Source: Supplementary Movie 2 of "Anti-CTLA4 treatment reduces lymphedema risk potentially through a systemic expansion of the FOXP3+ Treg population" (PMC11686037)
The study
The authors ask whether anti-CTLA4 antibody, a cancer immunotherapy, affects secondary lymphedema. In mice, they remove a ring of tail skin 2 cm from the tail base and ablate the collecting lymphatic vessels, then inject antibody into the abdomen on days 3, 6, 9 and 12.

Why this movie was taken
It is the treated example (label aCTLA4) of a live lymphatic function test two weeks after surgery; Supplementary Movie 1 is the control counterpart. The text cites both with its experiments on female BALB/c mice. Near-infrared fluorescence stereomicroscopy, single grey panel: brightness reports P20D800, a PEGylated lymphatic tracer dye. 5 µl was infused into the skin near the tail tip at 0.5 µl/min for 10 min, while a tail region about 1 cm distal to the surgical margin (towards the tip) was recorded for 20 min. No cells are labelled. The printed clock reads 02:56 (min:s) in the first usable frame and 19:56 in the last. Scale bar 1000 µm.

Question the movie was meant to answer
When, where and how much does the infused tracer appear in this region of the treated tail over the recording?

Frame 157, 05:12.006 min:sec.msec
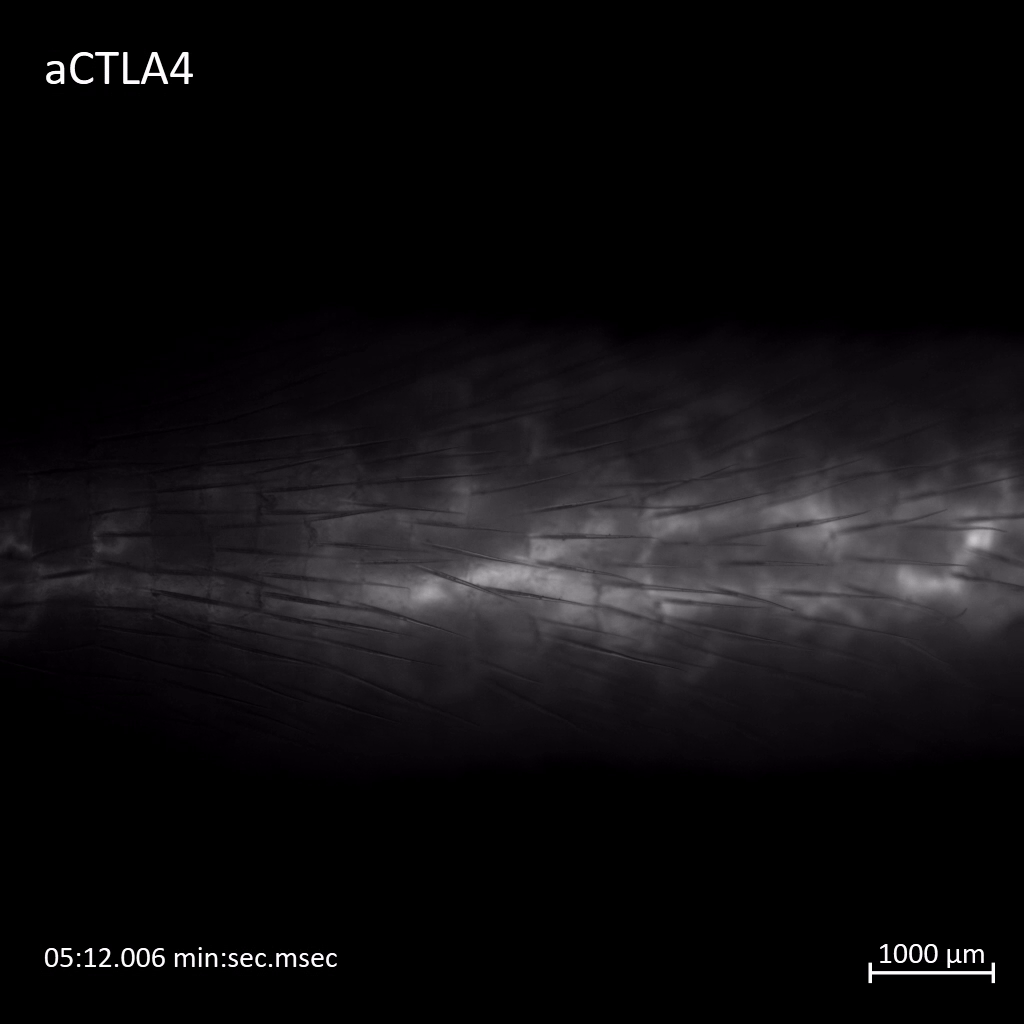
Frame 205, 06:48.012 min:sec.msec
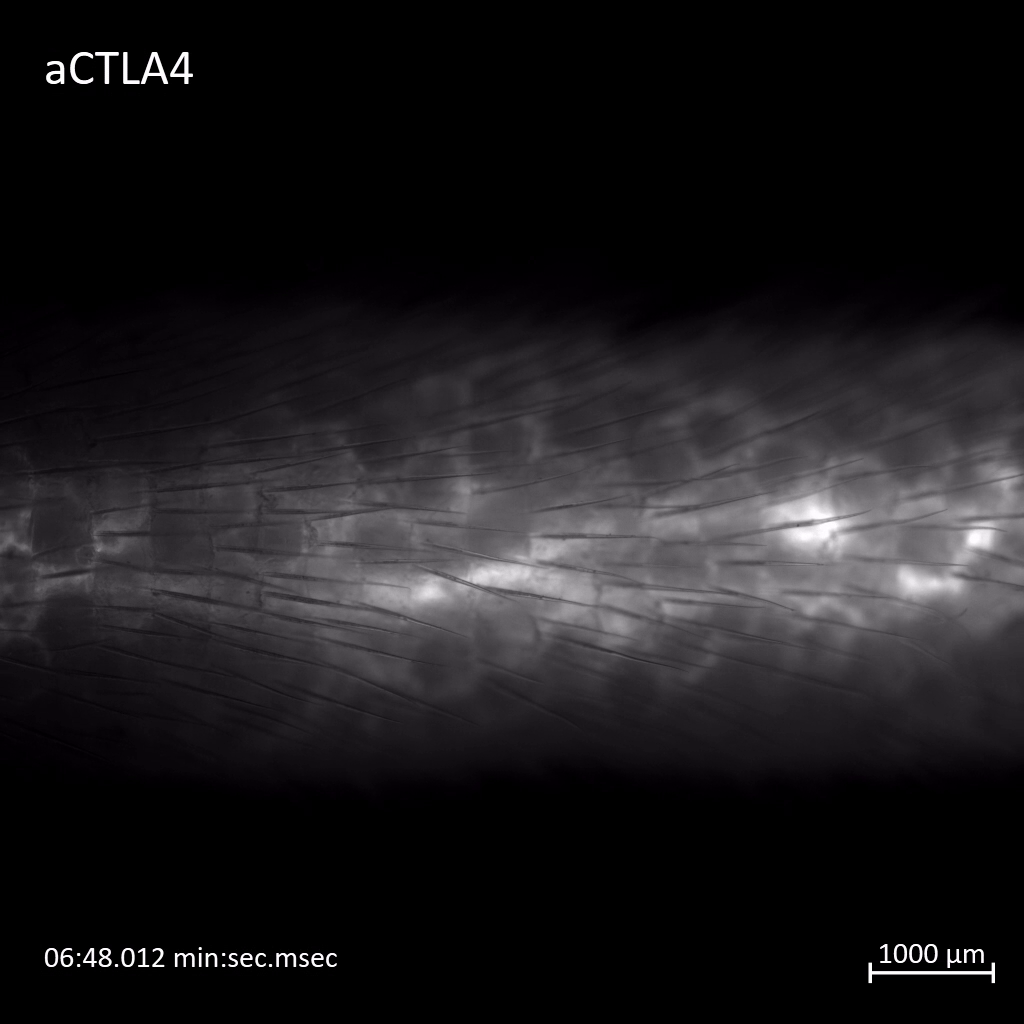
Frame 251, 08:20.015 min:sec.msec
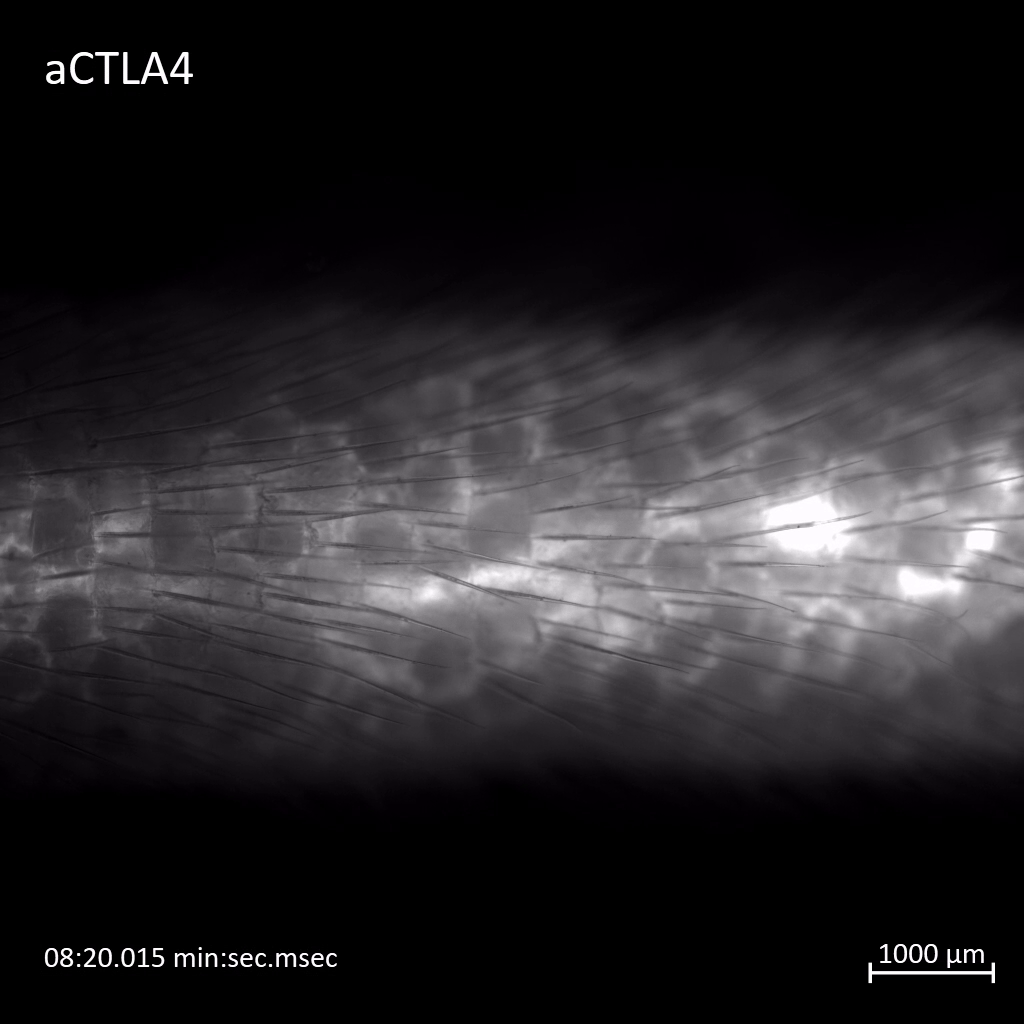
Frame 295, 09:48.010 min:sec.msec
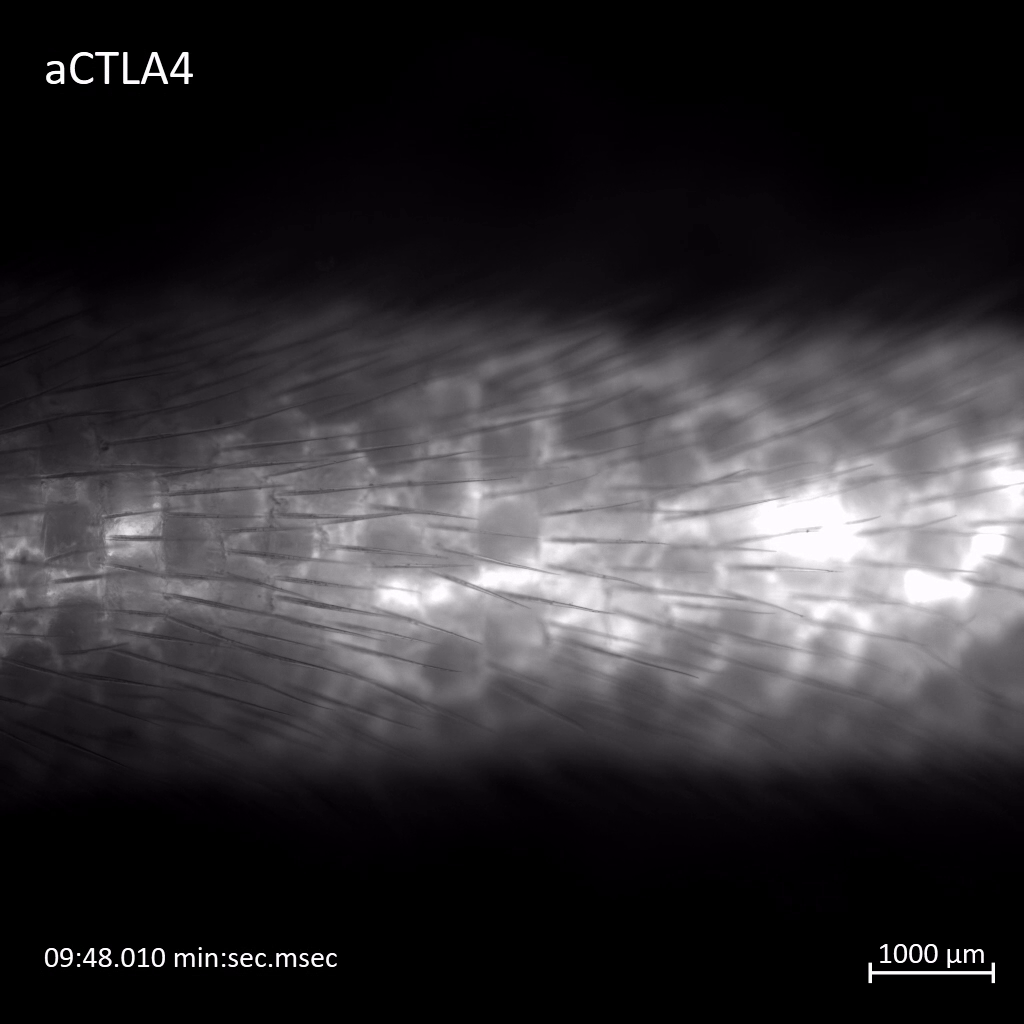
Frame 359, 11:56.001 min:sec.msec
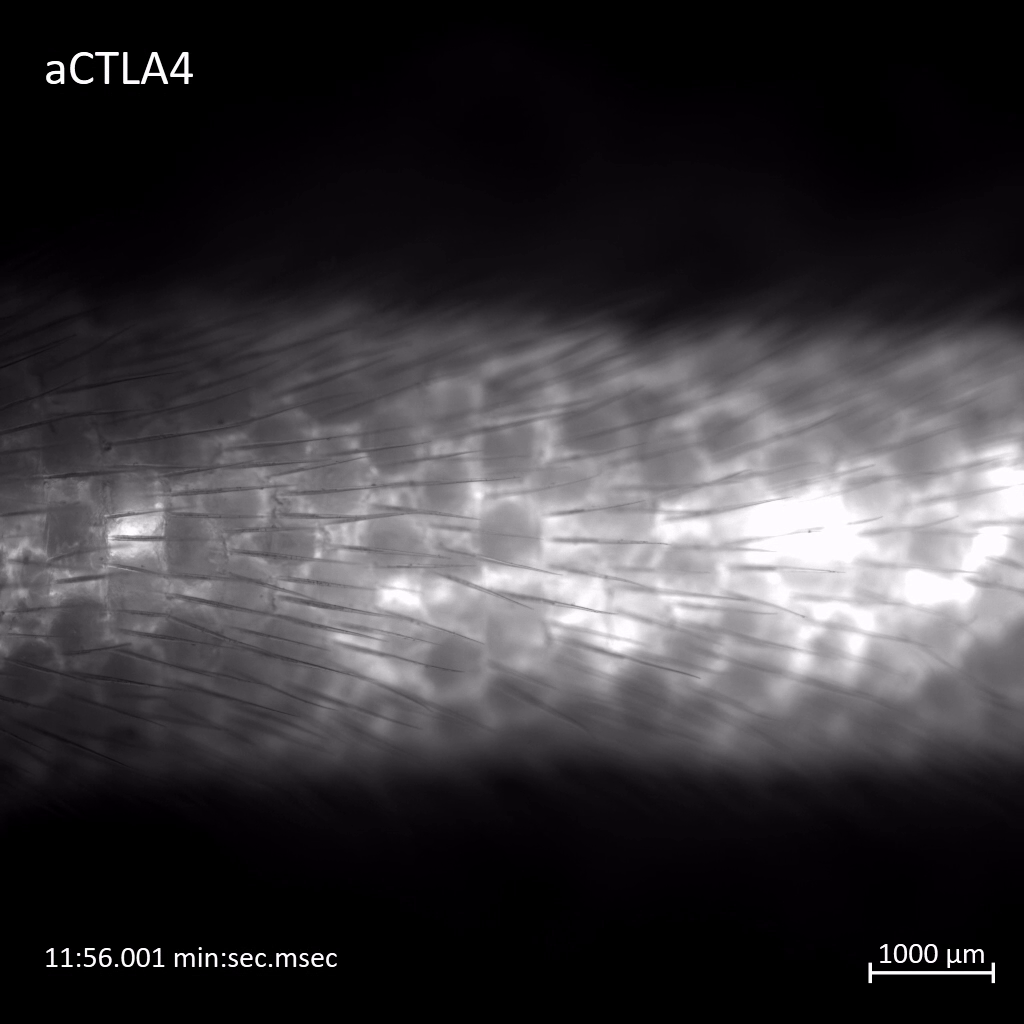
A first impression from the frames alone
Neighbouring stretches of one probable collecting vessel beat at independent rates, and the fastest loses its rhythm soon after infusion presumably ends. Seen (earlier frame-by-frame notes): repeated local dimming and refilling from about 04:10. Near 08:00 the rates are about nine, seven and six a minute from the tip-side stretch to the base-side stretch. The fast rhythm starts about 05:34 and breaks up at about 10:54 into single beats 25 to 60 s apart. Established: collecting lymphatics have muscular, valve-bounded segments and beat faster when filling pressure rises. Inference: wound obstruction and infusion leave each segment under its own pressure, so the vessel works as several uncoupled pumps that move little net fluid. The loss of coordination, beyond the mere presence of pumping, could help explain why skin empties slowly although the path beats.

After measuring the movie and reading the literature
Lymph vessel segments fall into step after infusion
In one treated mouse tail, neighbouring segments of a pumping lymph vessel beat at different, at most loosely related rates during dye infusion; once the inflow stopped the fastest slowed sharply, and one middle segment then began to follow the wound-side segment, with 27 of its 28 beats coming about two and a half seconds after one of that segment's beats.

What could not be tested comes first: pressure was not measured, infusion stopped once in one animal, and the control has too few beats before its stop. Cause is therefore inferred.

The path in this treated tail does beat in pieces. Kymographs show abrupt borders between contracting stretches, found again by clustering. During infusion C1 beat about 9 per min, D about 6 (peak 8.8), F about 5, the tip-side stretch A 3-4.5 and C2, a converging branch the first reader did not separate, 2-2.5. Beats span two to three frames and intervals wander, so 2 s aliasing is unlikely.

The timing holds. Brightness stops rising at frame 316, and at 315 in the control, about 10:30, which I take as inflow end. C1's regular run ends at 10:29, its best-fit rate change is 10:52, and later beats come mostly 20-86 s apart. F does not slow.

The interpretation needs turning round for one pair. Before frame 317, 7 of 29 D beats fell 1.8-3.6 s after an F beat; afterwards 27 of 28 did, with phase R=0.94 and none of 3,000 shuffles as large. D answers each F beat or every second, later up to every fourth. Testing for hidden 2:1 locking during infusion gave a weak relation (R=0.38, p=0.018, uncorrected), and C2-F and A-C1 also show weak relations then. So the segments were loosely related, not proven independent. C1 is not reliably locked to D after infusion. F's front ran base-first in 15 of 15 beats just after infusion, as it had early on, and was mixed late in infusion.

The simplest account is load-dependent pacemaking: upstream segments slow when inflow ends and the steady wound-side one leads its neighbour. Elapsed time, anaesthesia and a shared hidden source remain open. The front, about 1 mm/s, is slower than published 8-10 mm/s. That poor coordination explains slow emptying is unsupported; net flow is unmeasured.

The control too has separately timed segments, but its clearest beats run tip-first in 7 of 7, so direction is not general and no treatment effect is claimed.

The paper reports pulse frequency and amplitude (Fig. 3F, Suppl. Fig. 4E), not segments, coupling or direction. Ex vivo work shows inflow pressure and flow alter wave direction and reach. This is a new in vivo case of a known kind. Practically, frequency from one region depends on the segment chosen and on whether infusion is running.

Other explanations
1. Overlapping vessels instead of one chain: partly true, C2 is a converging branch. C1, D and F lie end to end and the D-F change remains. As full explanation 10%.
2. 2 s aliasing: beats span 2-3 frames and intervals wander; 7% for C1, about 1% for D-F.
3. Chance locking: 0 of 3,000 shuffles in each post-infusion half (n=15 and n=13). The D-F pair was picked after looking at several pairs, which does not rescue chance at this strength. Under 2%.
4. Locking was already there during infusion at 2:1 and the first-harmonic test missed it: tested. Second harmonic R=0.38, p=0.018 over the whole epoch, none of three sub-epochs significant (p 0.12-0.93). A weak coupling that became strong is possible, 35%; equally strong hidden locking 5%.
5. Light scatter from F into D: would give near-zero lag and a dip on every F beat. 2%.
6. Run-down, anaesthesia or tracer effect instead of inflow end: C1 slows within about 25 s of the kink while F does not slow, but C2 stops and D slows late. 25% as main cause.
7. A third, unseen pacemaker or shared pressure pulse driving both F and D: not excluded, 30%.
8. Saturation hiding beats in A and D: 3%.

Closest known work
Nearest: PMC12148206 (opened, passages), rat mesenteric 3-4 valve segments ex vivo. Same: wave direction and reach depend on inflow pressure and flow; retrograde bias at equal pressures. Differs: ex vivo; imposed flow lowers frequency there, whereas C1 here is fastest during infusion. Left as new: an in vivo, obstructed-tail sequence in one animal in which two adjacent segments go from weakly related to tightly locked when infusion stops.
PMC7600536 (opened, passages): mouse popliteal; in vivo beats start mostly downstream (93% retrograde as quoted in PMC12148206), downstream pressure recruits pacemakers, loss of Cx45 uncouples. Differs: 7-10 mm/s waves, no infusion step.
PMC3744037 (opened, passages): rat tail NIR, dominant-vessel packet frequency higher at arrival than at steady state. Differs: one site per vessel, no coupling.
PMC5147819 (opened, passages): model; stretch raises frequency, oscillators synchronise also at half or double the input frequency.
PMC6639358 (opened, passages): mouse tail lymphedema with an intact vessel, packet frequency and amplitude only.
PMC10692214, PMC4742072 (abstracts only): models of contraction timing.

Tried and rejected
Whole-chain entrainment rejected: only D-F is firm; C2-D moderate (R=0.62, n=13, p=0.009, but p=0.15 in 317-400 alone); C1-D not significant. C1-C2 coincide above chance before (p=0.03) and after (p=0.001) infusion, so that pair does not show a clean switch. Complete independence during infusion rejected as too strong after testing second harmonics and reverse phase. A fixed 2:1 rule rejected: ratios are mixed. Base-first as new after infusion rejected: F also ran base-first before frame 190. Base-first as general rejected: control 7/7 tip-first. Cross-correlation was ambiguous in lag. Movement and saturation checked. No treatment claim: one animal per group.

